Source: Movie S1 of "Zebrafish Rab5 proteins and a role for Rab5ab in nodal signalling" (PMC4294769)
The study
The authors knock down or overexpress individual zebrafish rab5 genes, which encode small GTPases linked to early endosomes and endocytosis, and examine early embryonic development. Knockdown is by antisense morpholino oligonucleotide (MO) injected into the yolk at the 1-4 cell stage.

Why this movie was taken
It belongs to the part on epiboly, the spreading of the blastoderm over the yolk cell. Cold depolymerises microtubules, so embryos were held at 20 °C to test the part played by yolk microtubules when Rab5ab is reduced. Whole living embryos are filmed; no fluorescent marker or stain is described. Upper half of the frame: embryos injected with control MO. Lower half: embryos injected with rab5ab MO (5 ng according to the text). Both groups are filmed together, starting at 3 h post fertilisation (hpf) and continuing for 18 h. No clock or scale bar is visible in the frames supplied; the frame interval and scale are not stated.

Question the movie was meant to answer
How do control MO and rab5ab MO embryos each develop over time at 20 °C, and do the two groups differ?

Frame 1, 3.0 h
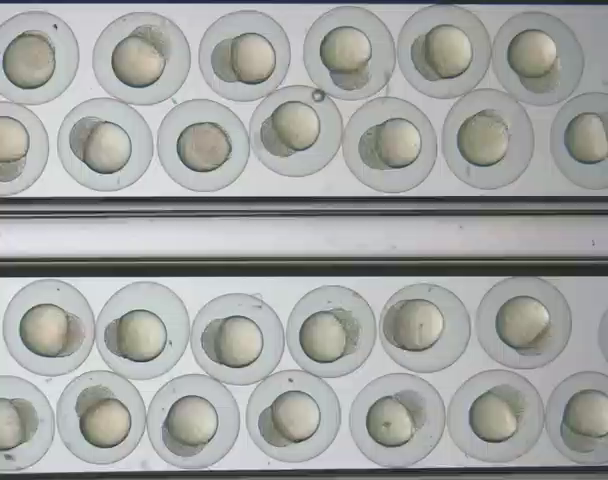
Each zebrafish embryo is at the blastula stage: a cap of dividing cells, the blastoderm, sits on one large yolk cell inside its chorion. The blastoderm stands as a high, grainy mound with a clear constriction where it meets the bare yolk, so epiboly has not begun. The grain probably reflects individual blastomeres. Embryos lie at different angles, and in a few the cap faces toward or away from the viewer, so cap heights cannot be compared strictly.

Normally, the yolk domes into the blastoderm, which thins as deep cells intercalate and then spreads to enclose the yolk. From other work, the surface epithelium (enveloping layer) is attached at its margin to the yolk syncytial layer, whose actomyosin helps tow it vegetally. Yolk microtubules help move the syncytial nuclei, and endocytosis removes yolk membrane ahead of the margin.

Rab5ab, a GTPase linked to early endosomes, might act in that membrane removal, in signalling or in cell adhesion. Holding embryos at 20 °C should weaken microtubules, asking whether Rab5ab-depleted embryos cope worse; cold also slows development generally, which the control MO embryos account for. At this point both groups look alike, with intact yolk cells and similar caps, so the rab5ab MO embryos enter epiboly without an obvious earlier defect.

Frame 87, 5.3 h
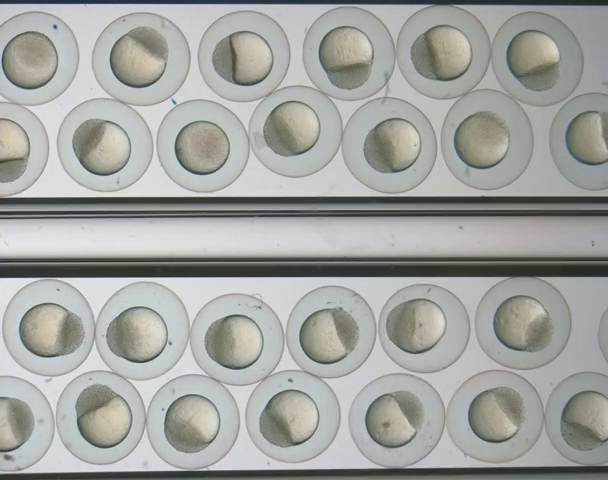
The blastoderm is compacting and settling onto the yolk in both groups, passing from the high blastula toward the oblong-to-sphere stages. The caps lose height and the constriction at the blastoderm-yolk junction becomes shallower, gradually rather than in one step, so many embryos now have an almost continuous round outline. The blastoderm grain also becomes finer and more even, as expected if blastomeres keep dividing without growing.

The rounding probably reflects cells packing more tightly under a tense enveloping layer. Much of the yolk is still bare, and where the blastoderm-yolk boundary is seen side-on it looks fairly flat, so neither clear doming nor substantial vegetal spread is visible. Embryos at 28.5 °C would be near 50% epiboly at this age, so the control lag fits general cold slowing.

A few rab5ab MO embryos keep a more bulging cap and a visible notch, perhaps a slight delay, but varied orientation and overlap with controls prevent a firm distinction. Rab5ab depletion has not blocked this early rounding.

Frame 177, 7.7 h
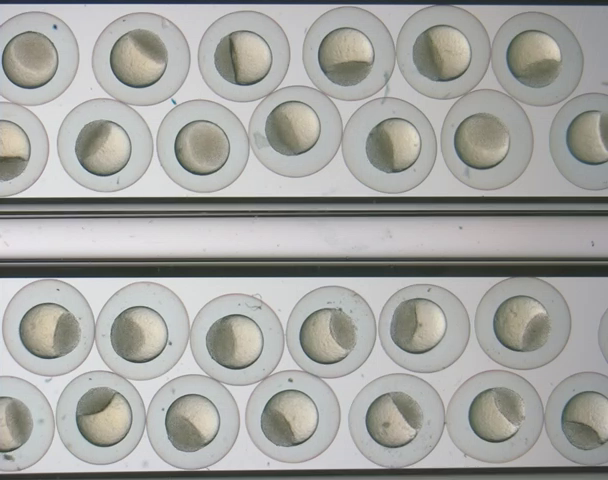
Both groups complete the rounding and reach roughly sphere stage, with the blastoderm settled into one nearly continuous outline with the yolk. The rab5ab MO embryo with the tallest cap and deepest notch loses both, mostly between about 5.7 and 6.5 h, then changes little. This weakens the earlier hint of a lasting delay: compaction still proceeds with Rab5ab reduced.

The caps become darker and finer-grained, probably because the blastomeres keep dividing and pack more closely. Some rab5ab MO caps still have slightly bumpier edges, which might mean larger or less tightly held surface cells, but the difference is small and inconsistent.

The blastoderm margin has barely advanced in either group, leaving more than half of the yolk bare in embryos seen side-on. Doming is not evident either, although tilted margins make boundary curvature hard to read. Because the controls are equally held back, cold probably explains the slow pace, whether through general slowing or weakened microtubules. Any Rab5ab requirement in yolk-covering epiboly remains untested here.

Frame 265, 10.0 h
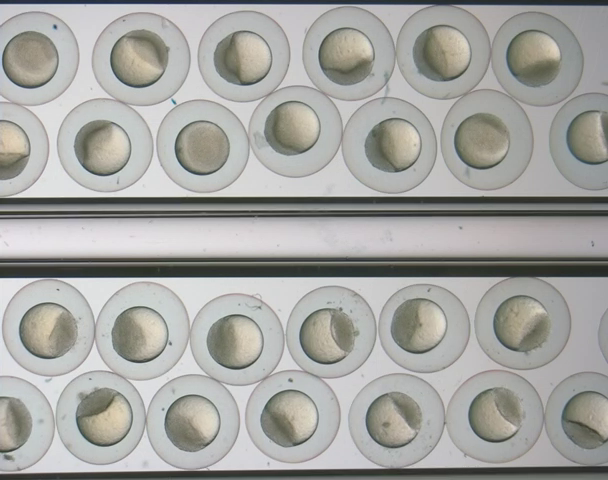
The two groups are now diverging: in control MO embryos the yolk cell domes up into the blastoderm, the opening step of epiboly, while most rab5ab MO embryos lag. In controls seen side-on, the blastoderm-yolk boundary goes from nearly straight to a rounded yolk bulge from about 8.5 h. The blastoderm thins to a paler, smoother crescent over it, but its margin advances little. Doming normally involves deep cells intercalating radially beneath a spreading enveloping layer, so cold has delayed but not blocked this step.

Many rab5ab MO caps stay thick, dark and grainy, with flat boundaries or ones that sag into the yolk; a few show some yolk bulging, so the defect is variable. Several have ragged surfaces, and one has a growing clump protruding from its cap after about 8.9 h, probably cells being extruded or dying. This strengthens the earlier hint from bumpy edges: reduced Rab5ab may weaken surface integrity or cell adhesion. The failure to thin need not follow from that, because knocking down Rab5ab in the yolk cell alone also leaves the blastoderm thick and slow to spread (PMC8585776), and this early MO should reach both yolk and blastomeres. The microtubule contribution cannot be separated without 28.5 °C embryos.

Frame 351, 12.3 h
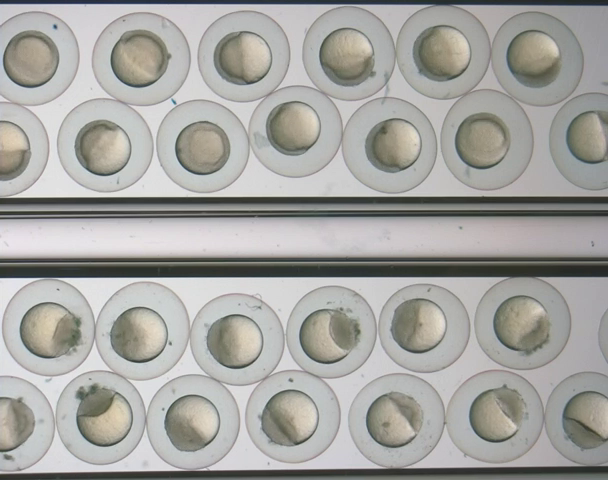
The control MO embryos continue into early epiboly while many rab5ab MO caps begin to break up. In controls, the yolk dome deepens and the blastoderm becomes a thin, even shell; from about 10.8 h, caps facing the viewer become a paler centre ringed by a darker rim, as expected if yolk now fills the cap. The margin advances only modestly, from about 40% to 50% of the embryo's length in one seen side-on, so thinning outpaces vegetal spread.

Rab5ab-depleted embryos mostly keep a thick cap with little margin advance, though a few show some doming. Dark, rounded clumps accumulate on the outer surface of several caps, and the clump noted earlier enlarges and splits into several. These are probably dying or extruded cells, suggesting that the enveloping layer is failing to hold the blastoderm together; poor adhesion or general MO toxicity could explain this. The yolk cells still look intact, so visible damage begins in the blastoderm rather than by yolk rupture. This does not place the primary defect there: a yolk cell short of Rab5ab could fail to support the tissue above it before breaking itself. A few controls carry small clumps too, so cold or handling may contribute slightly.

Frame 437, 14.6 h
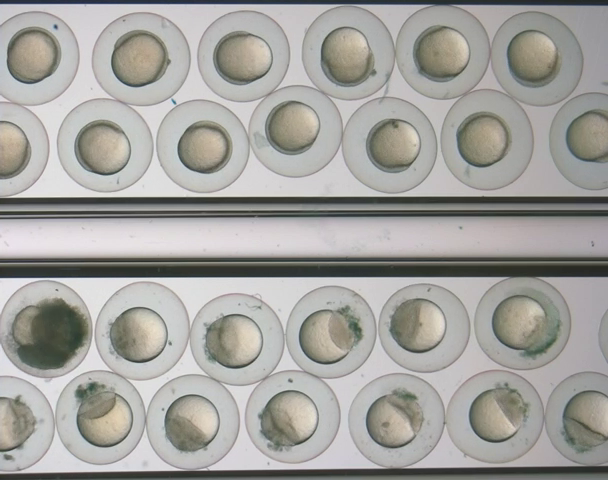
The control MO embryos keep spreading the blastoderm over the yolk and begin to draw in its margin, while cell loss in the rab5ab MO group worsens until one embryo bursts. In controls the blastoderm thins into a narrow, even rim around a yolk cell that now fills the cap. In embryos seen side-on the margin lies about 50-60% of the way to the vegetal pole, so 20 °C slows spreading but does not abolish it. By 14.6 h several controls have a shallow waist there. In other work a yolk-cell F-actin network that regulates epiboly first forms at 50% epiboly (PMC2652113), so the waist is probably this network starting to tighten.

Most rab5ab MO caps stay small and thick, their margins hardly moving and without a clear waist, as shed clumps accumulate on more of them. In the embryo that bursts, pale froth appears at the cap margin by about 13.7 h, dark material wells out there by 13.8 h and engulfs much of the embryo by 14.2 h, and the remaining yolk then shrinks. This is probably yolk-cell rupture, with yolk escaping and precipitating. Cell shedding preceded it by hours, but the leak starts at the blastoderm-yolk junction, so failure of the yolk cell's own margin is a possible cause. Another cap is dispersing into loose debris around an intact yolk. General MO toxicity remains possible.

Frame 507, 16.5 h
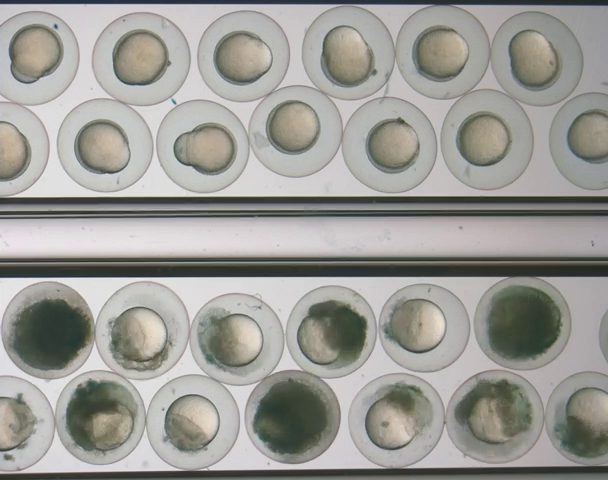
The rab5ab MO embryos are now failing one after another, while the control MO embryos stay intact and the waist at their blastoderm margin deepens. In one Rab5ab-depleted embryo a cleft opens along the blastoderm-yolk boundary and pale lobes bulge from the margin at 14.9 h; yolk pours out within minutes and dark material surrounds the yolk cell by 15.2 h. Another goes from froth at the margin to spreading dark material at 15.9-16.1 h, and a third shows frothy lobes from about 16.4 h. The yolk cell therefore seems to give way at or near the margin. Some caps have already dispersed, but others are still compact, so rupture does not require loss of the cap. Damage to the yolk syncytial layer that anchors the blastoderm is one explanation; high-dose Rab5ab knockdown in the yolk cell alone also stalls epiboly by 50% and ends in bursting (PMC8585776). Three embryos still have thick caps over undisturbed yolk, so timing varies.

In controls, the thin blastoderm rim covers roughly 65-75% of the yolk in side-on embryos, and bare yolk bulges beyond the waist. In one embryo it is pinched into a distinct knob by 16.5 h. Marginal actomyosin is probably tightening faster than the margin advances vegetally; cold-weakened yolk microtubules or a soft yolk cortex could contribute. Rab5ab-depleted yolk cells show no comparable waist before bursting, which fits the reduced marginal actin and myosin reported after yolk-specific knockdown.

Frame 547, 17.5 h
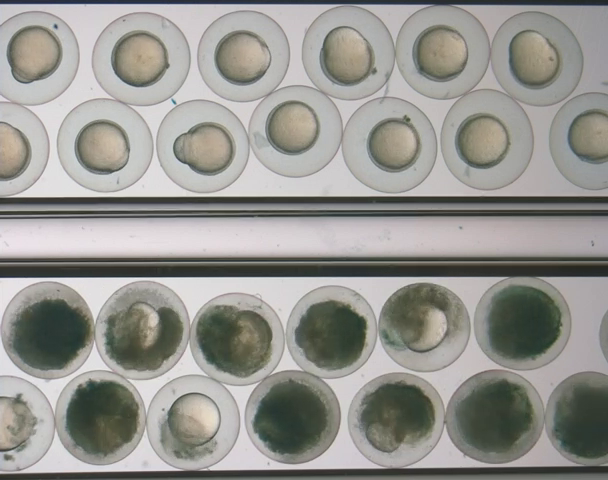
The control MO embryos continue epiboly, while most remaining rab5ab MO yolk cells collapse. In controls, the thin blastoderm advances over the bulging yolk, reaching about 70-90% of the way to the vegetal pole in embryos seen side-on: the pinched-off knob shrinks, other waists become shallower and outlines rounder. Substantial vegetal spread is therefore possible at 20 °C, whatever remains of the yolk microtubules, which are not seen here. The marginal constriction looks largely transient; a tightening actomyosin ring could both pinch the yolk and help close over it.

In one Rab5ab-depleted embryo, a dark lobe swells by 16.7 h at the end of the pale pockets that had spread from the cap side, and expands around the yolk as the clear remainder shrinks, supporting yolk escape. In its neighbour, the yolk mass first withdraws inside a persisting outline before darkening, perhaps because contents leak through the damaged cap side. In an embryo whose yolk cell had stayed undisturbed beneath a thick cap, a pale blister forms near the margin at about 16.9 h and yolk streams from that spot by 17.0 h, again placing the break there. Another embryo's thick cap loosens into debris from about 17.0 h while its yolk stays round, so here the blastoderm visibly falls apart first. Without warm-temperature controls, a specific microtubule interaction remains unproven.

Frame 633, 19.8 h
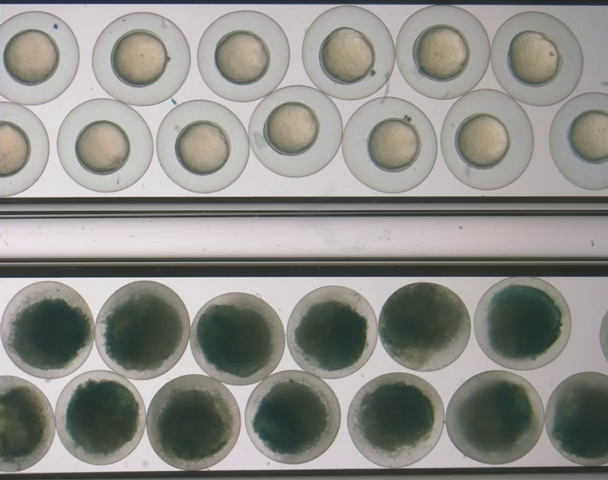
The control MO embryos bring the blastoderm over most or all of the remaining yolk, while the last visible rab5ab MO yolk cells rupture. The control with the pinched-off knob draws it in steadily, leaving a small bump by 19.1 h and a smooth outline by 19.5 h; most other bulges disappear too. A thin rim now follows nearly the whole yolk in most controls, so epiboly is probably near completion, although blastopore closure cannot be confirmed at these angles. Two side-on controls still carry a low bulge of yolk beyond a notched margin, so the group is not quite synchronous. This supports the marginal constriction being transient and compatible with epiboly in the cold.

In the Rab5ab-depleted embryo whose cap had loosened, brownish material spreads through the yolk from the cap side by about 18.1 h, the round yolk collapses by 18.7 h, and the contents turn opaque by 19.1 h. An embryo at the edge of the field loses its cap and ruptures over nearly the same period. Yolk proteins probably precipitate in the perivitelline fluid, held by the intact chorion. Later change is mostly further darkening, as expected after lysis, but whether microtubule loss caused it remains untested.

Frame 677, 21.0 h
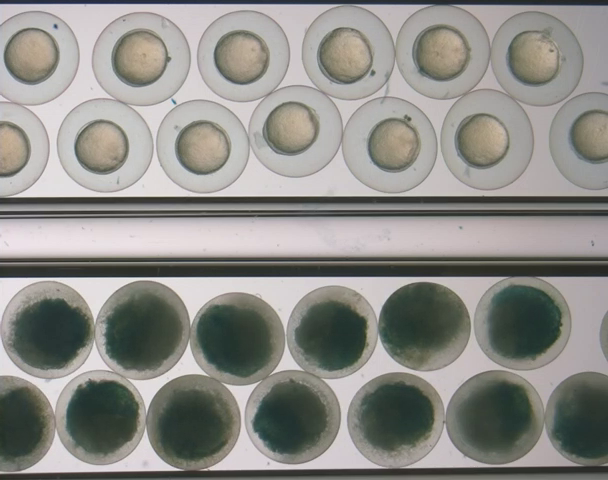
The control MO embryos keep the blastoderm over a largely or fully enclosed, intact yolk and now change only slowly, while the rab5ab MO embryos are dead. In several controls the thin rim becomes clearer and somewhat thicker along one side. This probably reflects cells converging toward the future dorsal axis, as in late gastrulation, although no axis, head or tail bud can be identified, and tilt could contribute. In one control, pale froth appears from about 20.1 h where the late blastoderm margin had been notched and grows into an irregular outgrowth; a second develops a smaller pale patch late in the interval. These may be shed cells, but froth at the margin also preceded yolk rupture in Rab5ab-depleted embryos, so early failure is possible. Both yolk cells are still whole at the end.

Among Rab5ab-depleted embryos, the last partly translucent one, at the edge of the field, becomes more evenly opaque, mostly by 20.2 h, as expected if remaining yolk protein precipitates after lysis. The others hardly change.

The movie thus ends with controls late in epiboly and Rab5ab-depleted embryos lysed. The rab5ab MO is lethal here at 20 °C, but without warm-held embryos or a rescue in the film, neither a microtubule interaction nor MO specificity is shown. Elsewhere, rab5ab mRNA rescues most embryos after yolk knockdown (PMC8585776), which favours a specific effect.

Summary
A zebrafish blastoderm must thin and spread until it encloses the yolk cell, keeping its surface epithelium and margin intact against tension. At 20 °C both groups begin alike: high blastoderm caps at 3.0 h settle into rounded, sphere-like embryos by 7.7 h. Control MO embryos then dome from about 8.5 h, thin into an even shell by 12.3 h, and cover about 50-60% of the yolk by 14.6 h. A waist forms at their margins by about 14.6 h and is deepest near 15.5-16.7 h, but most bulges are drawn in by about 19.5 h, and the embryos look late in epiboly at 21.0 h.

Most rab5ab MO embryos keep thick caps whose margins hardly advance. Clumps, probably shed or dying cells, gather on the blastoderm from about 9-12 h. The first embryo lyses at about 14 h, most of the 13 in view have ruptured by 17.5 h, and all are opaque by 21.0 h. Several leaks begin at or near the blastoderm margin. Rab5ab is therefore probably needed for thinning, spreading and keeping the embryo intact. The movie does not say whether the blastoderm or the yolk cell fails first at the molecular level; yolk-only knockdown gives poor thinning, arrest and, at high dose, bursting (PMC8585776).

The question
The movie clearly answers the descriptive question: the groups differ strongly. At 7.7 h they are nearly indistinguishable; at 14.6 h controls are in epiboly with intact yolk cells, while rab5ab MO caps are stalled and shedding, and one embryo has burst. At 17.5 h most rab5ab MO embryos have ruptured and controls are still enclosing the yolk; at 21.0 h all visible controls have whole yolk cells, two with pale outgrowths, and no rab5ab MO embryo survives.

It answers the mechanistic question only partly. Cold-held controls complete most of epiboly, but microtubules are not seen and no 28.5 °C embryos are shown. High-dose yolk knockdown of Rab5ab bursts embryos maintained at 28.5 °C (PMC8585776), so bursting alone does not demonstrate a special sensitivity to microtubule loss. MO toxicity is not excluded here, although mRNA rescue in that study argues for a specific effect.

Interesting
1. Blastoderm shedding precedes yolk rupture by hours, yet the break itself often starts with pale froth or blisters at the blastoderm-yolk margin, sometimes under a still compact cap. Rab5ab may be needed both in the surface epithelium and in the yolk syncytial layer. I am confident of the order, less of the cause. Test by knocking down Rab5ab in the yolk cell alone at 20 °C, with membrane and cell-death markers, E-cadherin staining, and MO-resistant *rab5ab* mRNA.

2. Most Rab5ab-depleted yolk cells rupture between 14 and 18 h, overlapping the controls' marginal constriction, but without forming a comparable waist. Published yolk knockdown reduces marginal actin and myosin, though its high dose also constricts the yolk ahead of the margin (PMC8585776). So tearing by a stalled, tense margin is possible but not favoured, and a weak yolk cortex or gradual toxicity could give similar timing. This is a low-confidence guess. Test by imaging marginal actomyosin and lowering its contractility, asking whether lysis is delayed.

3. Controls pinch the yolk, one into a distinct knob, then recover. Cold may unbalance marginal tightening and vegetal advance, perhaps through weakened yolk microtubules. The recovery is clear; the cause is uncertain, since temperature affects many processes. Test by imaging yolk microtubules and comparing cold with nocodazole at 28.5 °C.

